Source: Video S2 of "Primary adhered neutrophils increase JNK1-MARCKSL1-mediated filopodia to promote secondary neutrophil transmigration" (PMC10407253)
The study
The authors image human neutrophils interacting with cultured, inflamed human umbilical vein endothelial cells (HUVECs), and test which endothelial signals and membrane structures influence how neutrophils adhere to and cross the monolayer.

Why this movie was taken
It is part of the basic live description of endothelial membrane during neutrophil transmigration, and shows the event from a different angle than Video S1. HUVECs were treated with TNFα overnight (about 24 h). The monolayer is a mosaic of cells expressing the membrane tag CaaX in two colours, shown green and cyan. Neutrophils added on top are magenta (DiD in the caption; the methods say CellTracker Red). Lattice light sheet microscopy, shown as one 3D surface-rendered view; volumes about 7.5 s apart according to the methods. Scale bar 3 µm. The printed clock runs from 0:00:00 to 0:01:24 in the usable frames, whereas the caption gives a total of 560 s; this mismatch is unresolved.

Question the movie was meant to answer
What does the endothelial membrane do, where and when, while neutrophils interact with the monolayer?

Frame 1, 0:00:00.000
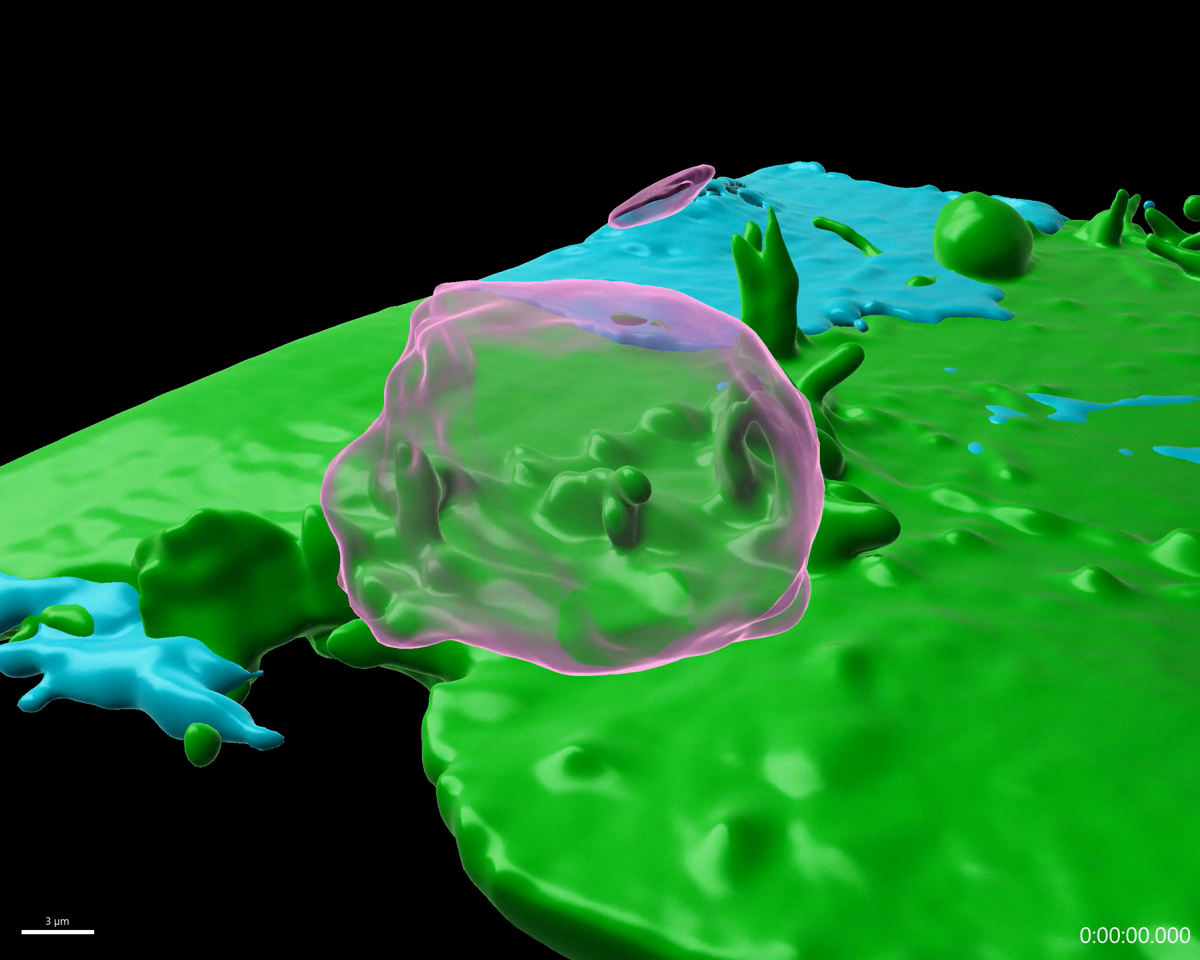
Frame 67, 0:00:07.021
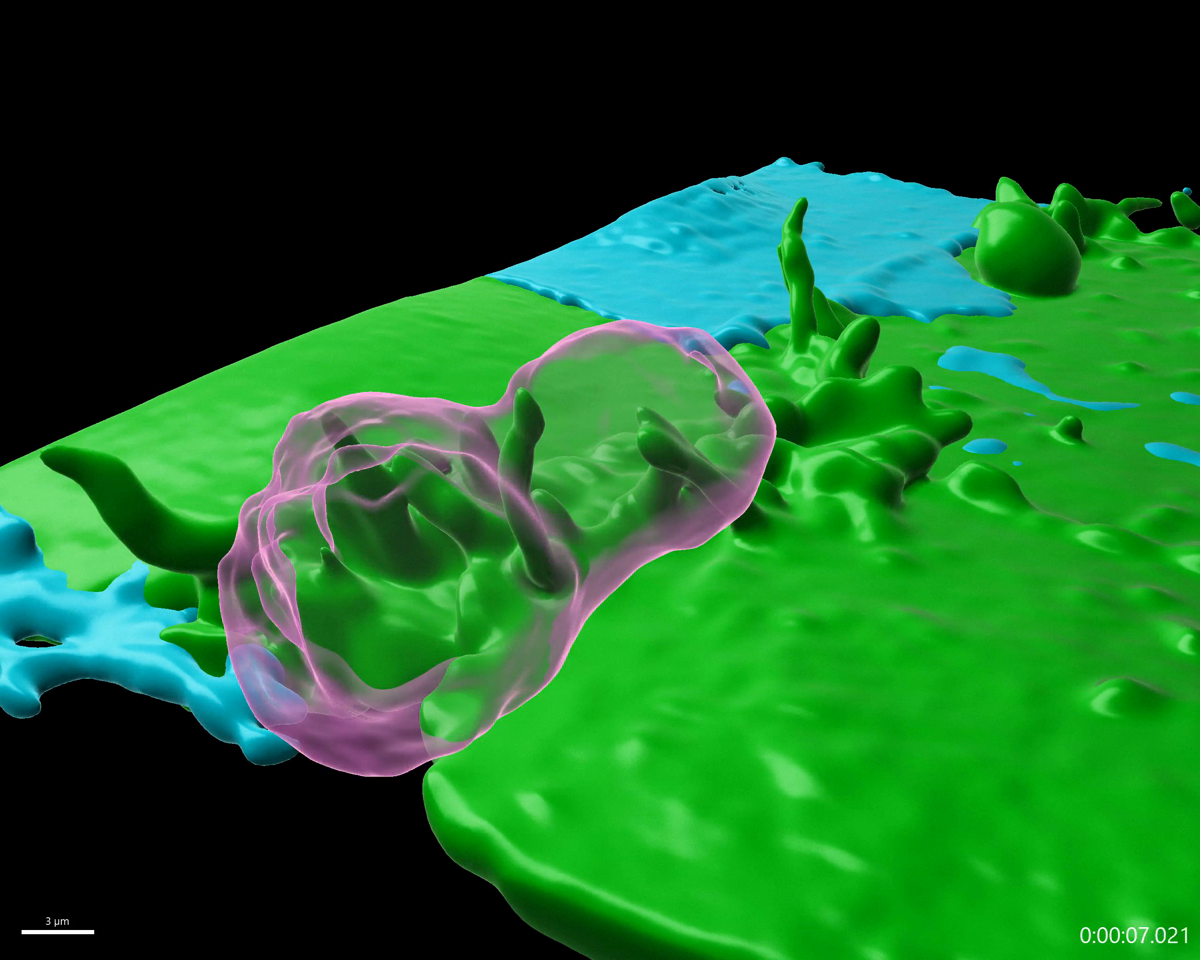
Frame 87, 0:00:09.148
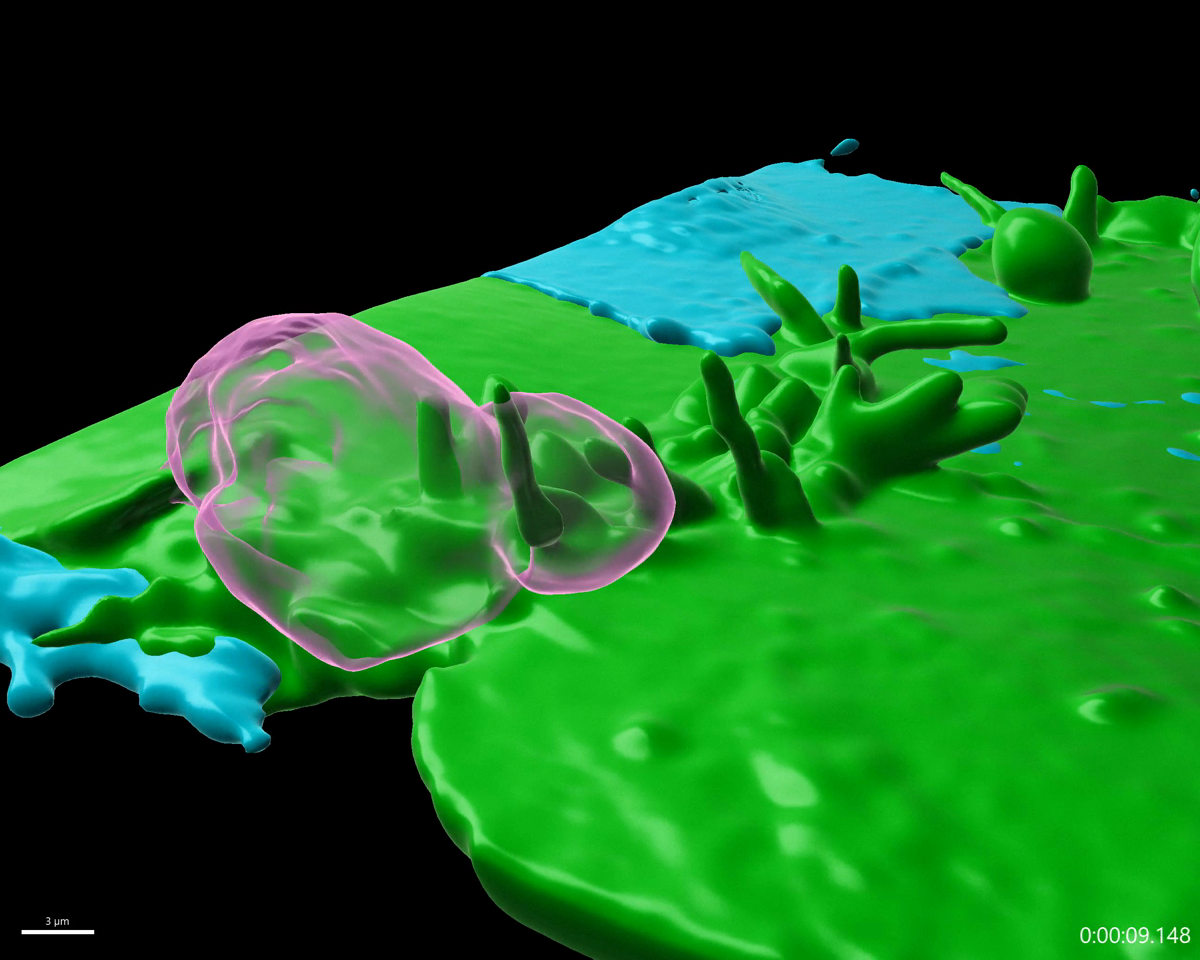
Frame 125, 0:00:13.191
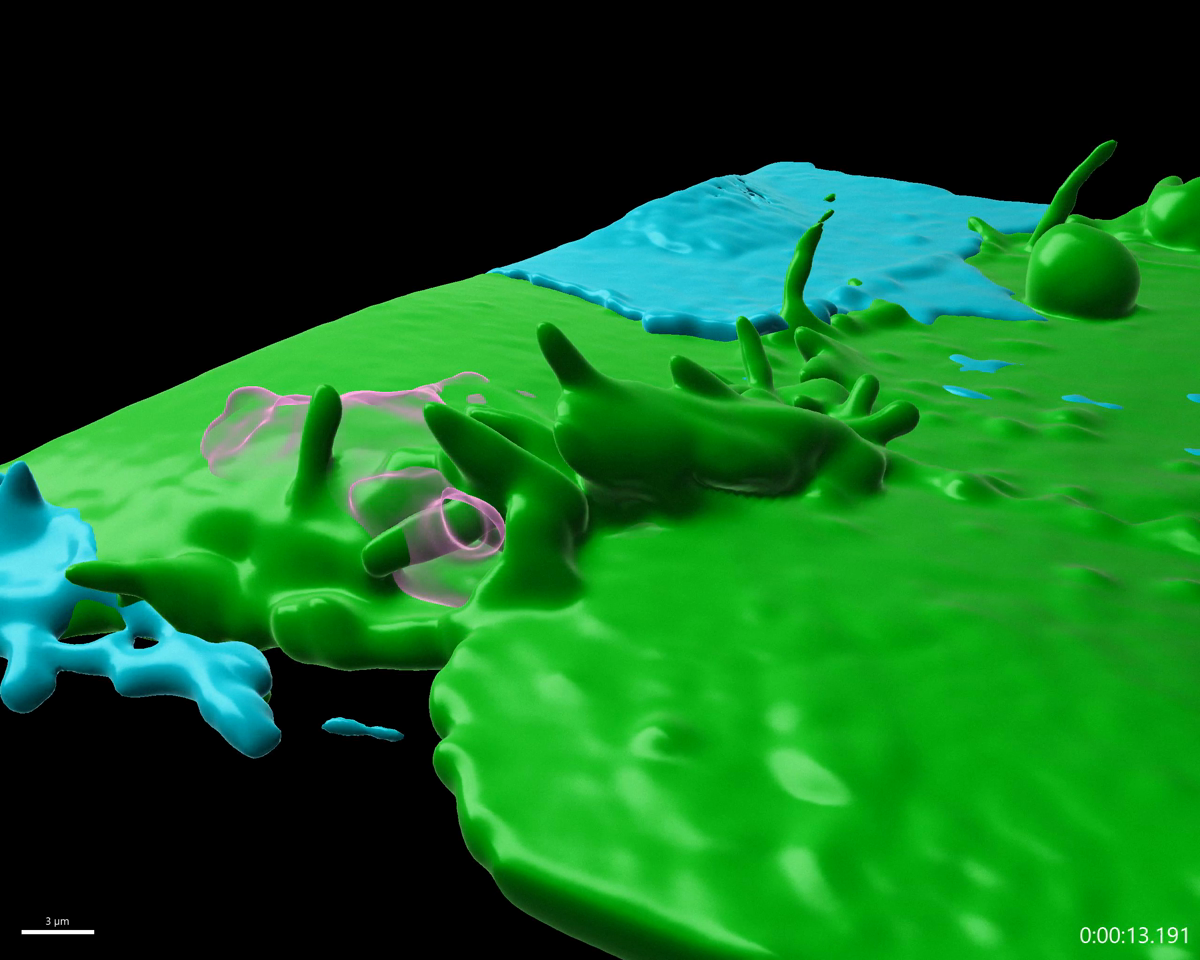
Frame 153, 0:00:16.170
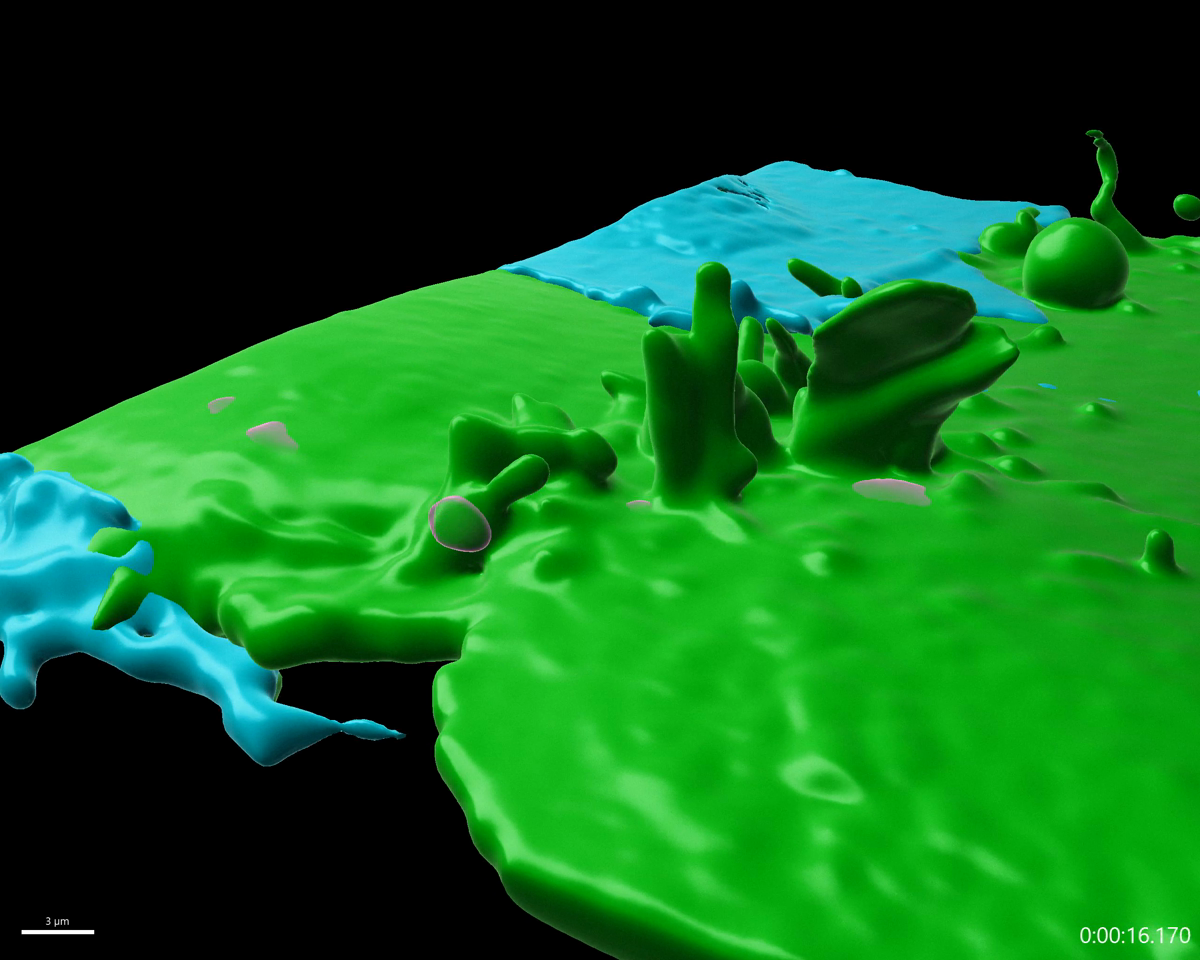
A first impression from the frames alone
The ruffling band may trace a hidden junction between two cells carrying the same tag. Fingers and sheets recur along a band that begins at the notch and runs inward, while the membrane on one side stays very smooth and that on the other is dimpled and carries scattered bumps. This is seen in early, middle and late frames, with and without a neutrophil on top. The notes treat the band as a hotspot on one cell. Two neighbours with the same tag would have an invisible boundary, and the smooth and dimpled surfaces could be two cells. Junctional overlap is a known place for endothelial protrusions. This would explain why the band persists, why it ends at the notch, and why neutrophils disappear at its base. The surface rendering cannot show a same-tag boundary, so this is inference.

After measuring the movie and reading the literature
Ruffling band probably follows an endothelial cell border
In one recorded event, a long-lived strip of waving membrane on inflamed vessel-lining cells probably marks where cells overlap, since both neutrophils seen crossing went under its notch end; this fits the movie's caption and an earlier paper from the same group, and a hidden border between two same-coloured cells is unproven.

The tests that would decide this, a junction stain, nuclei, raw channels or cross-sections, cannot be run on a surface rendering, so what follows is one event with two crossings and no independent repeat.

The observation holds. The movie contains 85 distinct volumes, and in five of five successive windows the same oblique strip of green membrane, from the notch inward, is the liveliest place on the endothelium. In Video S1, the same event from another angle, the strip changes by 27-41 grey levels per volume against 3.5-13.4 on the flanks. It persists when no neutrophil lies on it. The smooth-versus-dimpled flanks are weaker: relief differs twofold in S1 but not in S2.

What does the strip follow? Where membranes part at the notch, one sees layers. Both neutrophils (2 of 2) sink there beneath an arch of the left green sheet. Under the first arch lies a mostly green floor with some cyan; under the second, a cyan floor. Cyan also emerges between the left sheet and the green strip in front, in 34 of 85 volumes in S2 and 40 of 85 in S1, but steadily only in the second half. An earlier count of 68 was inflated by a neighbouring cyan patch. A neutrophil sliding under one endothelial membrane and over another is what crossing at a border looks like, and I infer that the band marks a zone of cell overlap, at about 75%.

Several results go the other way. The one border that can be seen, the cyan/green edge at the back, is quieter than the band in all five windows. The band is present in the first two fifths without a visible seam. All border evidence sits at the notch end. That the inland stretch divides two green cells is therefore only about 35% likely: cyan shows on both sheets, so green overlapping cyan, or bleed-through between colours, may suffice.

The idea is not new. The source captions already place the crossing at a junction of green and cyan cells, while the text speaks of apical filopodia and leaves their relation to junctional protrusions open. The group's 2021 paper, PMC8437435, described such ruffles in single-colour monolayers, compared them with VE-cadherin, and reported passage beneath the protruding neighbour and reuse of an exit. What remains is the unproven assignment of this single band to a same-tag border. Why the membrane ruffles there is untested.

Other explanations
1. Green/cyan junction as captioned, a green cell overlapping cyan, no second green cell (about 40%). For: caption; cyan floor in the second of 2 openings. Against: green on both flanks of the inland band; first opening's floor mostly green.
2. The left sheet looks green only because the two colours are rendered at nearly the same height (thin layers or spectral bleed-through) and belongs to the cyan cell; counted within rival 1. For: flush cyan patches and streaks on both sheets. Against: the arch over the second neutrophil is wholly green. Raw channels are needed.
3. Hotspot on the open apical surface of one cell, not at a border (about 25%). For: authors call the structures apical filopodia; quiet visible edge; no seam in the first two fifths. Against: fixed band shape, other membrane below 2 of 2 openings.
4. Display artefact (under 3%): repeated frames removed, band in both views; the views share data, so only viewing-angle effects are excluded.

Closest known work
Nearest, opened: PMC8437435 (Arts et al. 2021, eLife), same group, same kind of lattice light sheet movies. Ruffles in single-colour mNeonGreen-CaaX monolayers named junctional membrane protrusions; dynamics map compared with VE-cadherin; one neighbour ruffles and the other does not; neutrophils pass beneath the protruding cell; Fig 2D-E legends describe green/turquoise cells with a second neutrophil at the first one's exit; dynamics rise after crossing. Its figures were not viewed, so whether 2D-E is this recording is unknown. Same: the general idea, single-tag monolayers included. Left as new: only the assignment of this one band to a same-tag border, which is unproven.
PMC10407253 (source, opened): caption already says junction.
Not opened, search results only: PMC7815704 and PMC4320108 (junction-linked or local endothelial lamellipodia); PMC8121105 (T-cell diapedesis at tricellular junctions).

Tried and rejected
Wide S1 seam window (68 of 85 volumes): included the front-left cyan patch; replaced by a check. Column profiles of dark shading for band width: too noisy. Band position from row peaks in S1: scattered. Flank texture as proof of two cells: present in S1, absent in S2; the earlier flank rectangle in a check was contaminated by protrusions. S3-S5 as controls: no junction visible.

